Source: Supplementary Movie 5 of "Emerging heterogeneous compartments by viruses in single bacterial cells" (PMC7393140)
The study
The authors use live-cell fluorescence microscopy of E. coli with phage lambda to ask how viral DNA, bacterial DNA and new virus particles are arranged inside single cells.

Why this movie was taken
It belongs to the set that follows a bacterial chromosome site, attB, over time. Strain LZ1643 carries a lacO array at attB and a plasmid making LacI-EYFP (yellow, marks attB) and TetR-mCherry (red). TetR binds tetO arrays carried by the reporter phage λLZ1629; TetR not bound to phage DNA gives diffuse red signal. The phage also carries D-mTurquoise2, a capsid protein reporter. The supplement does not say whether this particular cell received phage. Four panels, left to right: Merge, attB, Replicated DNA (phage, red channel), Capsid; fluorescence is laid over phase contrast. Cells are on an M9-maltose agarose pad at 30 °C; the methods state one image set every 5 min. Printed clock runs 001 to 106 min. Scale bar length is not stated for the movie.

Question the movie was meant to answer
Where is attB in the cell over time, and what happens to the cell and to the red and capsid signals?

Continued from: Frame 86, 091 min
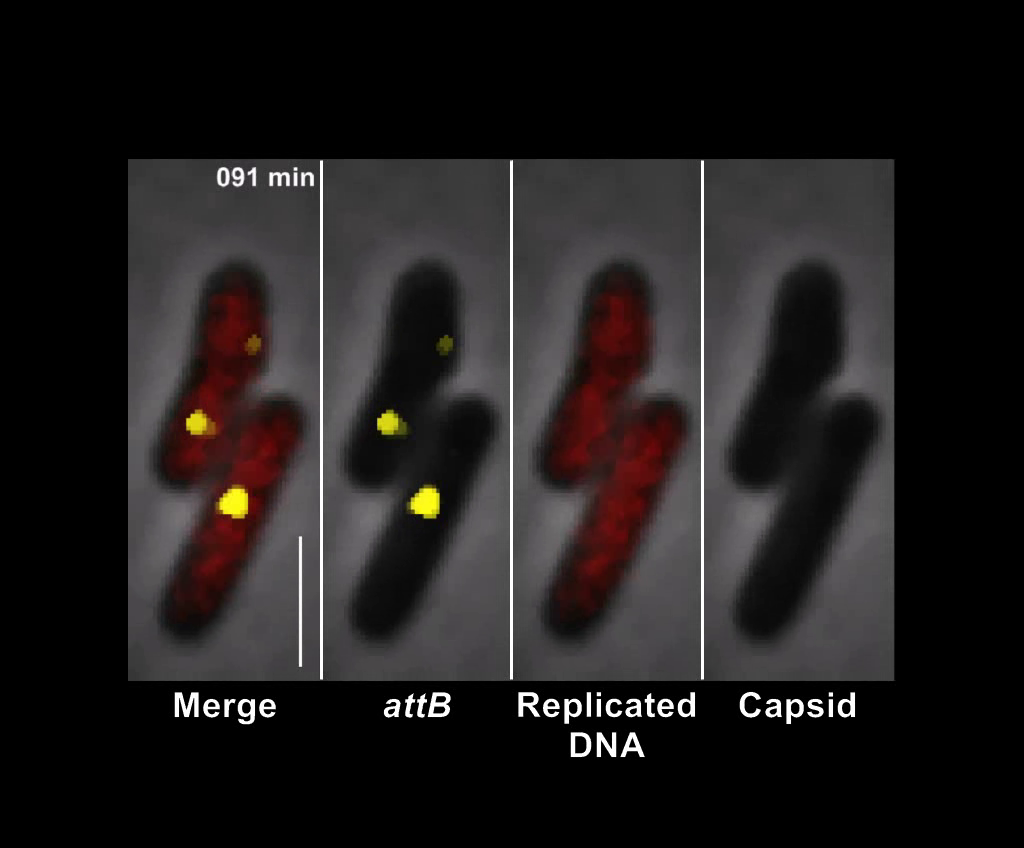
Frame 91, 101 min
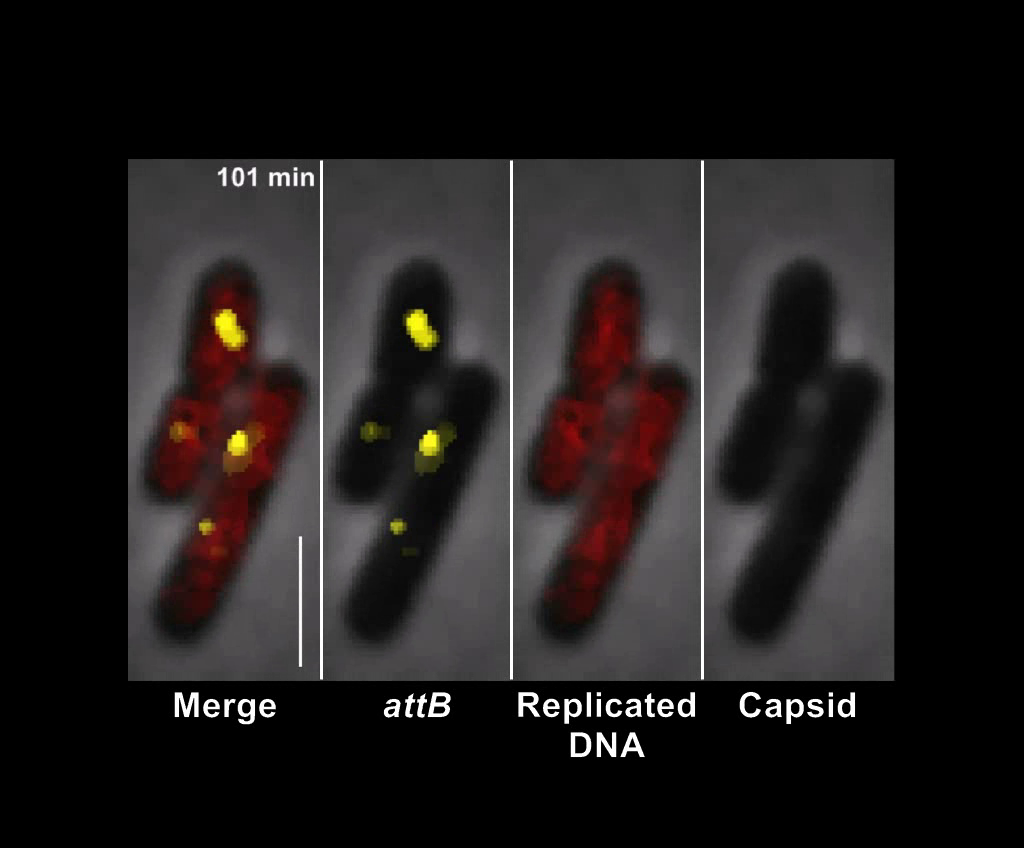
The longer daughter now shows two attB copies, so both daughters have copied this site. Its single large focus at 91 min is replaced by 96 min by a compact focus and a dim, elongated one, on opposite sides of midcell. At 101 min they lie about 0.3 and 0.6 along the cell, with brightness reversed. This fits sisters paired within the large focus and then released quickly, with slower separation afterward. At another E. coli site, sisters likewise part abruptly and then slow [PMC3749930].

In the bulged daughter, the outer attB copy recovers strongly while the inner one fades almost to nothing at 96 min and stays faint at 101 min. LacI-EYFP signal summed over both cells also halves at 96 min and returns by 101 min, so a shift in focal plane probably dims copies in both cells, with depth or occupancy adding to the differences. By 101 min the outer focus is two-lobed, but another copying only about 35 min after the sisters resolved would be early; locus movement is at least as likely. TetR-mCherry dips again at this cell's bend, now more waist-like, perhaps as division begins.

Both cells keep growing and their new poles overlap further. TetR-mCherry patches there remain broad, without capsid signal, so phage replication remains unsupported.

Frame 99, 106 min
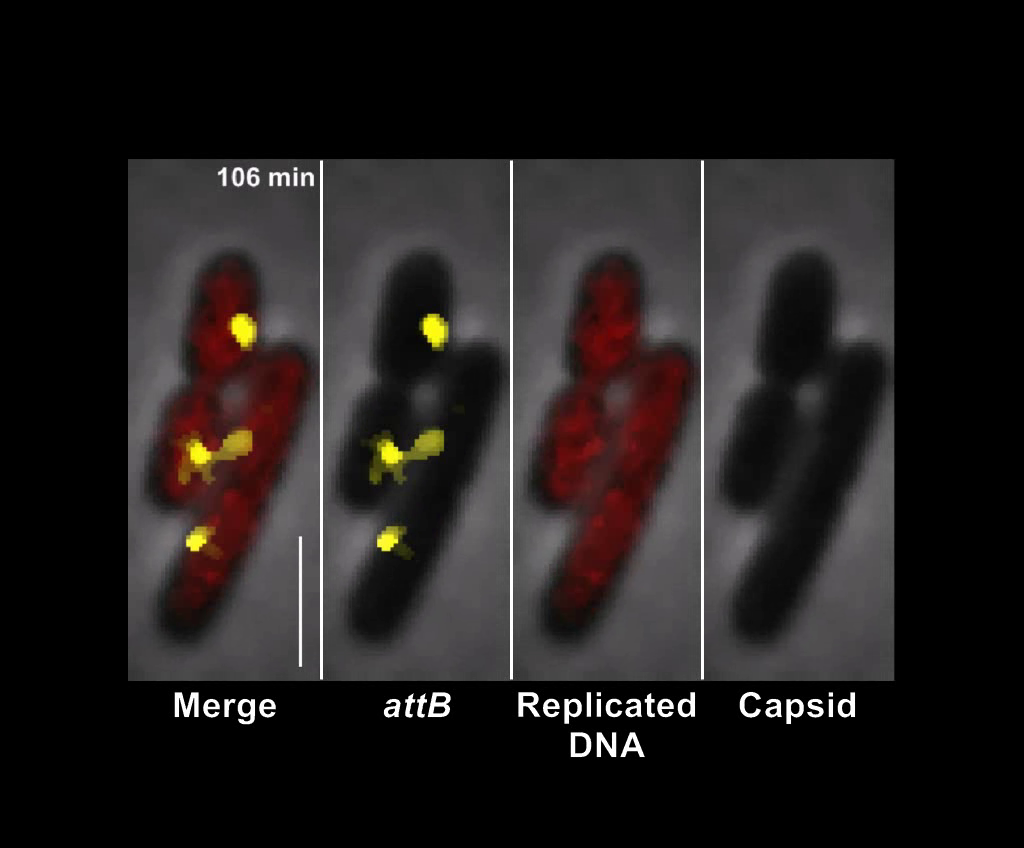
The bulged daughter is now dividing again, about 55 min after its mother first constricted clearly, with one attB copy on each side of the new waist. The pinch is deeper in outline and TetR-mCherry dips there, so the earlier dip at the bend probably marked the future division site between parting nucleoids. Its outer, two-lobed attB focus becomes compact at the cell's flank, favouring locus motion over a stable third copy, while its dim inner copy brightens and shifts toward the other pole.

In the longer daughter, the attB sisters separate by nearly another fifth, more than growth explains, and their brightness reverses again. The haze linking its upper focus to the neighbouring cell is probably blur or display contrast, since the envelopes separate the two chromosomes.

TetR-mCherry forms no persistent focus and capsid never appears. Through 106 min, attB follows ordinary copying, segregation and division without detectable lytic development; a silent or failed infection cannot be excluded.

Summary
This E. coli cell copies its chromosome, parts the sister attB sites and divides between them, with no visible lytic phage development. LacI-EYFP marks two separated attB copies at 1 min, already on either side of midcell. They wander until about 21 min, then double their spacing within 5 min, far faster than the cell grows, and lie near the quarter positions by 31 min. A constriction between them is clear at 51 min, and the daughters slide past each other as separate cells by 81 min. The cycle then repeats out of step: attB resolves into two copies in the bulged daughter at 66 min, but only at 96 min in the longer one. By 106 min the bulged daughter is constricting with one attB on each side. Nucleoid separation probably sets the overall trend, with random locus motion superimposed. Total cell length roughly doubles in the first 70 min. TetR-mCherry dims by about a third in the first 10 min, more than dilution explains. Its cell-wide total then stays roughly steady while its concentration falls, so growth accounts for most of the later dimming. It stays patchy without a lasting focus. Capsid signal never appears.

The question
The movie answers this partly. The attB answer is clear: its copies lie near one-third and just past midcell at 1 min, near 0.3 and 0.7 of cell length at 31 min, and on either side of the division site at 51 min. Each daughter inherits one and later shows two (from 66 min in the bulged daughter, from 96 min in the longer one). The cell grows and divides without lysis through 106 min. TetR-mCherry remains mostly unbound or weakly bound, and capsid is absent in every frame. In the companion lytic cell (Supplementary Movie 6), a compact TetR-mCherry focus is present from the first frame and capsid appears by 70 min, so the same reporters would have shown a lytic course. The supplement calls this cell non-lytic and, unlike the lytic examples, does not say it was infected. This is the pattern expected of an uninfected cell, but the movie cannot confirm that no phage entered, because silent or failed infection could look the same.

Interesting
First, the shorter daughter resolves attB about 30 min earlier and constricts first, at roughly four-fifths of its mother's length when she constricted. It is wider and covers about the same area as its sister at 91 min, so it may be no smaller in volume, or its replication may have started earlier. The asynchrony is clear but comes from one pair; volume measurements with a replisome marker in many pairs would test this.

Second, the longer daughter's attB stays one large focus, then splits within 5 min. Sister cohesion followed by abrupt release is plausible, with moderate confidence; late copying is the alternative. In other work, E. coli sister cohesion lasts about 7 to 30 min depending on the locus, and SeqA prolongs it by opposing topoisomerase IV [PMC3749930]. Imaging attB with a replisome marker every 30 s, with and without altered topoisomerase IV or SeqA activity, would separate the two readings.

Third, sister attB foci repeatedly exchange brightness. Movement in depth or changing LacI-EYFP occupancy could cause this; I am fairly sure it is not copy number alone. At 96 min the signal summed over both cells halves and then recovers, so a shift in focal plane probably adds to it at least once. Rapid z-stacks and a second, independent label beside attB would distinguish them, and would show whether visits to the cell edge are real.

